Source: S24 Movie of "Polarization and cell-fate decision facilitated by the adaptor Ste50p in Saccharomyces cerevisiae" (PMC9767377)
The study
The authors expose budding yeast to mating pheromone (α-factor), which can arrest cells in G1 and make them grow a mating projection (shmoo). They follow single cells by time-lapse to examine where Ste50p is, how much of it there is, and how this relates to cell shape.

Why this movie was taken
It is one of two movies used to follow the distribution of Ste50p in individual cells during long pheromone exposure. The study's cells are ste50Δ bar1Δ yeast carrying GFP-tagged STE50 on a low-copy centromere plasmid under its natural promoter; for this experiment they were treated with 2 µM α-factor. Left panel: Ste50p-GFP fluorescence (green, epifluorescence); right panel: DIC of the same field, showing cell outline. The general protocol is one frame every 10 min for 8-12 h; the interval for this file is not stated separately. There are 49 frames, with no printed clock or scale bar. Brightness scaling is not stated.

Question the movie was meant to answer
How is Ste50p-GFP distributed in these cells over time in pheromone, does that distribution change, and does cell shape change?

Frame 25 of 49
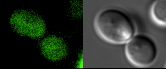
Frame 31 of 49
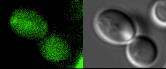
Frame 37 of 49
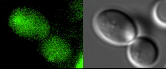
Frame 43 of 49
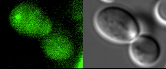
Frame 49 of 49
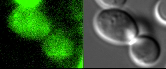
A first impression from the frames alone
Ste50p surges near both ends of the cell as a large round compartment becomes sharp. Frames: at 47 the far focus becomes large and saturated and a second, smaller bright patch appears beside the neck. In DIC a big round outline with refractile particles inside fills the middle. By 49 the signal is mostly diffuse and the outline is gone. The partner's fluorescence barely changes at 47. Inference: a rapid vacuole fusion or swelling may squeeze cytoplasm to both ends, or a stress or turgor event may trigger transient Ste50p clustering; Ste50p also acts in the osmotic HOG pathway (established). A focus shift is a strong alternative, because the partner's internal structure also looks sharper at 47.

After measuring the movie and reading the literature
Ste50 glow brightens around a briefly visible round compartment
Once, in one yeast cell, fluorescent Ste50 protein brightened along the cell's margins in the same frame that a large round compartment became visible inside, but whether the compartment displaced it, the focus changed or the protein gathered there was not determined.

The tests that would decide the cause are missing or went against the simple story. No cytosolic reference, vacuole dye or z-stack exists, and squeezing at constant total fails because the centre loses nothing and the whole cell gains 24%.

The event itself is real, but it is one event in one cell. Between frames 46 and 47 (about 470 min if frames are 10 min apart), Ste50p-GFP brightens at the far pole, lower flank and neck end while the centre goes only from 176 to 178 and the partner gains 5%. A round outline becomes visible in DIC at 47, weakens at 48 and is gone at 49, when the centre fills. The outside-to-inside ratio rises 1.18-fold, the largest of 27 frames, though earlier frames reached 1.14 and 1.13.

My preferred reading, at about 45%, is cytoplasm displayed around a vacuole-like body that comes briefly into the imaged layer. The same cell supports it at frames 10-11, where a round body overlies low GFP, and S19's large cell shows the centre falling below the crescent from frame 42 on. The illumination is a thin inclined light sheet, so height matters.

Several measurements speak against it. At 47 the ring area is not darker than its surroundings in absolute terms, and the best-fitting dark disc lies elsewhere. The far-pole focus precedes the ring. In S23 the ends brighten from frame 24 to 28 while the centre stays flat, before a round body is clear; this fits patches better. S19's small cell, which looked two-ended, has its bottom above its centre in only 2 of 9 measured frames. The transient form recurs in 0 of 5 other movies, three of them only sampled.

A change of height of this cell alone is the main rival, at about 30%. A bright cell arrives from frame 43 and touches it, and its outline gradient peaks at 48 while the partner's does not, but the ring contaminates that measure. Real recruitment is not excluded (about 15%). Stress clustering has no positive evidence.

The paper shows this cell at 410' in Fig 5 Part II F, before the event, and never mentions frames 46-49. It is the only paper I opened. What is left as new is small: a warning that in this cell the late two-ended signal should not be counted as polarity patches without a cytosolic reference.

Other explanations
1. Focus or tilt change alone, about 30%. For: the large cell's lower-left DIC outline gradient goes 35, 39, 41, 42.5, 49, 37 over frames 44-49 while the partner's stays 74-82; the neighbour is touching. Against: the ring contaminates that measure (edge position jumps inwards at 47-48), 39.7 was already reached at frame 40, and whole-cell GFP stays high at 49. 2. Real transient recruitment of Ste50p to the margin, about 15%. For: a true-looking far-pole focus existed before; S23 brightens at its cortex by frame 26, before the centre falls. Against: the lower flank rises as much as the ends. No cytosolic reference, so not excluded. 3. Light from the bright neighbour as main cause, about 5%: plausible at the top and far pole, too weak at the neck as measured outside the cell; scatter inside the cell is untested. 4. Osmotic or turgor stress, about 4%. For: the strain is ssk1-delete, which leaves osmotic signalling to the Ste50 branch (established). Against: far-pole edge 20.5, 19.25, 19.75, 19.75 px over 46-49, no swelling, a slight inward step of about 1 px. 5. Dying cell, about 1%: interior still changes at 47-49.

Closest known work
Nearest, and the only paper opened: PMC9767377 (source). Same: this cell's single focus, and S23's two-ended signal read as polarity patches. Left as new: the margin-wide rise at frame 47, together with the round outline, in 1 cell, 1 event. Seen only as search openings, not opened: PMC4586482 (vacuole and early G1 progress), PMC4411306 (Sho1 binding Ste50 under osmotic stress), PMC5864077 (models of several polarity patches). Exclusion of cytosolic proteins from yeast vacuoles is established knowledge; seven searches found no paper applying it to Ste50p patches, which is weak evidence of absence.

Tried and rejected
Gain or exposure jump: rejected, centre +1% and partner +5% while ends rise 19-46%. Whole-field focus jump: not supported, partner and right neighbour do not sharpen at 47 (a check for both; partner also). Conserved squeezing: failed. Cell swelling: not seen. Neighbour light as sole cause: too weak at the neck. Automatic ring and disc fits: disagreed with the eye-placed ring or sat at the search limit. S23 motion as a death test: spoiled by registration. Claim withdrawn from the first draft: S19's small cell is not reliably two-ended.

